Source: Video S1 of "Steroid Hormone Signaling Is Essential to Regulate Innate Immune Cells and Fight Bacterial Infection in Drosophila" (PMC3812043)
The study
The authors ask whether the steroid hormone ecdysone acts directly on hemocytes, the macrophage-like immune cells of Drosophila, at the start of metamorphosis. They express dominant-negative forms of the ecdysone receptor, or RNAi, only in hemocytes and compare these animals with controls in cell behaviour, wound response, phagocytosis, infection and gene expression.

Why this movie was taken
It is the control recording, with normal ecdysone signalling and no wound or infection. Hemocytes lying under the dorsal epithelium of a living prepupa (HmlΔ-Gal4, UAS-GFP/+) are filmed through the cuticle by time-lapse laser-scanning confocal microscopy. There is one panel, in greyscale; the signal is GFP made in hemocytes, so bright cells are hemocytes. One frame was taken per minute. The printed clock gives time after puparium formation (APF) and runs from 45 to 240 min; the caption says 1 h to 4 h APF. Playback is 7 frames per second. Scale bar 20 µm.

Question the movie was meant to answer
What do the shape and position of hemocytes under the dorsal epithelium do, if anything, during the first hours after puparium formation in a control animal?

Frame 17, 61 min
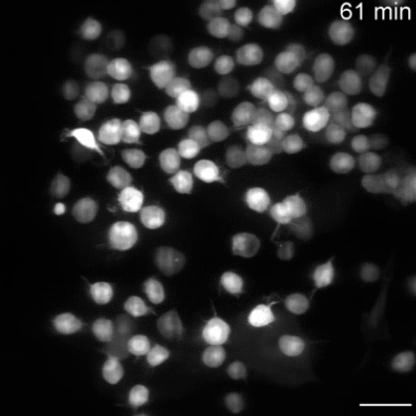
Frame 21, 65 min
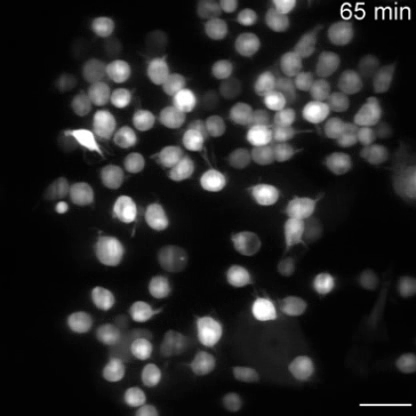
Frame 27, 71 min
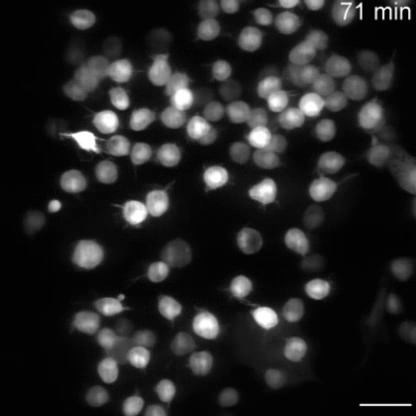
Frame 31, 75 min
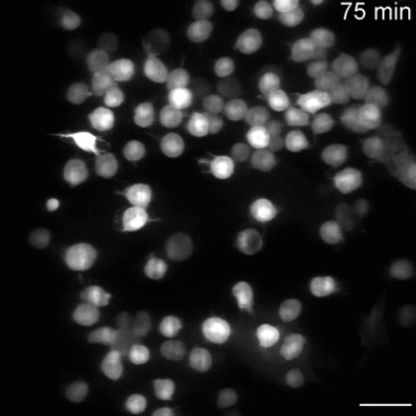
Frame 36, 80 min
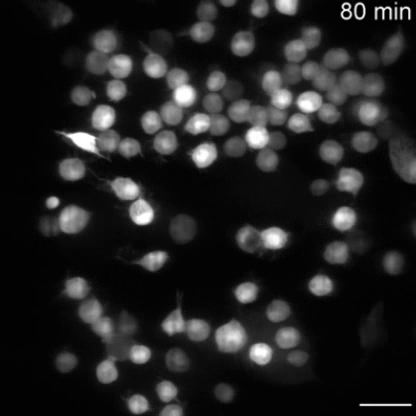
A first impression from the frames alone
Speed seems to rise first and persistence of direction later. From the notes' measurements: typical speed goes from about 0.9 to 1.3 µm per minute in the first hour or so and then levels off, whereas ten-minute net travel keeps growing to about 7 µm, with straighter paths after about 195 min. Inference: motility and polarity may be switched on by separate programmes, for example early adhesion and contractility changes followed by stable front-rear organisation. Falling density, with fewer collisions, or loss of slow cells from view could produce the same pattern.

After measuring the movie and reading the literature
Fly immune cells speed up gradually, without two steps
In one unwounded young fly pupa, resting immune cells speeded up gradually over about three hours; their paths also became somewhat straighter late on, but the proposed order, speed first and steady direction later, is not supported once cell speed, crowding and measurement error are considered, and was not clear in a second, wounded control.

When a fly begins metamorphosis, macrophage-like hemocytes leave resting patches under the skin and start to crawl. The first reader proposed two steps: full speed within about an hour, steadier direction later.

The strongest evidence for a late change first. In this unwounded animal paths do become straighter, from 0.46 (100 track segments, 45-95 min) to 0.57 (50 segments, 195-240 min), and still do so when equal noise is added to both. Nine of nine simulations with constant persistence gave smaller gains. Cells tracked through whole windows hint likewise. My earlier view, that jitter explains most of the pattern, is therefore withdrawn.

The order nevertheless fails. In a fit that separates positional noise, speed rises 1.21-fold from the first to the middle block and again 1.19-fold to the last, both intervals excluding no change. There is no early plateau. Mid-movie field jitter (0.6-0.7 µm/min against 0.14 at the start) probably makes raw speed look level too early: adding such noise to early tracks raised their speed from 0.71 to 0.93.

Nor is a separate persistence step resolved. Fitted persistence changes 1.19-fold [0.74-1.85]. The same fit returned 1.66-2.22 in nine of nine simulated twofold gains, but could miss a 1.5-fold gain. By the first reader's own refutation test, uncrowded cells turn about equally persistently early and late: 0.36 (45 tracks) against 0.42 (49), or 0.49 against 0.47 for larger steps. Matching speed and crowding gives straightness 0.50 in both, but from only 8 early and 19 late segments. A dip at 95-145 min followed by higher values from 145 min is not fully explained by jitter, which persists beyond it.

One other control-genotype film was testable. In wounded Video S3 speed rose 1.65-fold with persistence 1.04-fold [0.70-1.68] and flat turning: 0 of 1 repeats, although it starts only at 90 min and its straightness drifts upward slightly. Receptor-blocked cells barely move.

The source paper gives velocity at 1 h, random tracks later and gradual polarization of shape, but I found no time course. The nearest other paper, PMC3744071, reports the same migration onset.

Best account (about 65%): a graded speed rise with no resolvable separate persistence step. A modest gain of about 1.5-fold remains possible (about 25%). Cause and mechanism are untested; the main limit is one unwounded animal.

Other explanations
1. Modest persistence gain, about 1.5-fold, developing with or after the speed rise. For: S1 straightness gain of 0.11 against 9 of 9 constant simulations, full-window tracks, cosine rise after 145 min. Against: vanishes on speed-plus-crowding matching (8 vs 19 segments); fit includes no change; S3 flat in cosine and fit. About 25%.

2. Separate motility and polarity programmes, speed complete first (first reader). For: raw curves. Against: fitted speed still rises after 105 and after 195 min; uncrowded early cells about as persistent as late; not seen in S3. A full perturbation test needs graded receptor knockdown, not available. About 5%.

3. Crowding release alone. For: neighbours within 22 µm fall from 5.8 to 1.5; crowded cells travel less. Against: uncrowded cells' M10-M5 still rises from 18.7 to 51.6 µm². Contributory.

4. Jitter alone. For: a check. Against: early and late ends are both relatively quiet yet straightness differs, also under equal added noise. Rejected as sole cause.

5. Loss of slow cells. Full-window tracks show the same rise; selective departure not excluded.

6. Collective tissue flow. Direction alignment 0.03-0.17 vs 0.08-0.14 expected at random. Unlikely.

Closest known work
Nearest: PMC3744071 (opened, passages): same dorsal-patch hemocytes, slow and round in larvae, random single-cell migration by 2 h APF, speeds at 2-4 h APF, integrin dependence; no persistence time course in passages read. 
PMC3812043 (source, opened): onset, ecdysone dependence, one velocity time point. 
PMC3863427 (opened, passages): ecdysone activates motility; polarized shapes from 1-2 h APF; velocities ex vivo. 
PMC12393715 (opened, passages): speed and steering consistency at 26-28 h APF, no onset. 
PMC4334969 (abstract only): drift and artefacts bias in vivo immune-cell walk statistics. 
Left as new: only a graded speed time course over 45-240 min in one animal (and 90-290 min in a wounded one), a small quantitative addition.

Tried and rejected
My first draft said jitter explained most of the pattern; equal-noise comparison went against that and it is withdrawn. Three drift corrections gave the same raw trend. Velocity-correlation ratios beyond lag 2 were too noisy. The immobile cell's noise also peaks mid-movie, but one value is outlier-driven. The noise-cancelling displacement index was dropped as a pure speed measure because it depends on persistence. Twelve-minute straightness bins fluctuate (0.42-0.66) in both controls and peak at the end of each, at different clock times. S3 cells far from the wound behave broadly like all S3 cells; their last window is more persistent, 2.63 [1.82-3.41] vs 1.48 [0.92-2.28] min at the start, but 1.05 just before. The threefold simulation was replaced by 1.5- and 2-fold power tests.

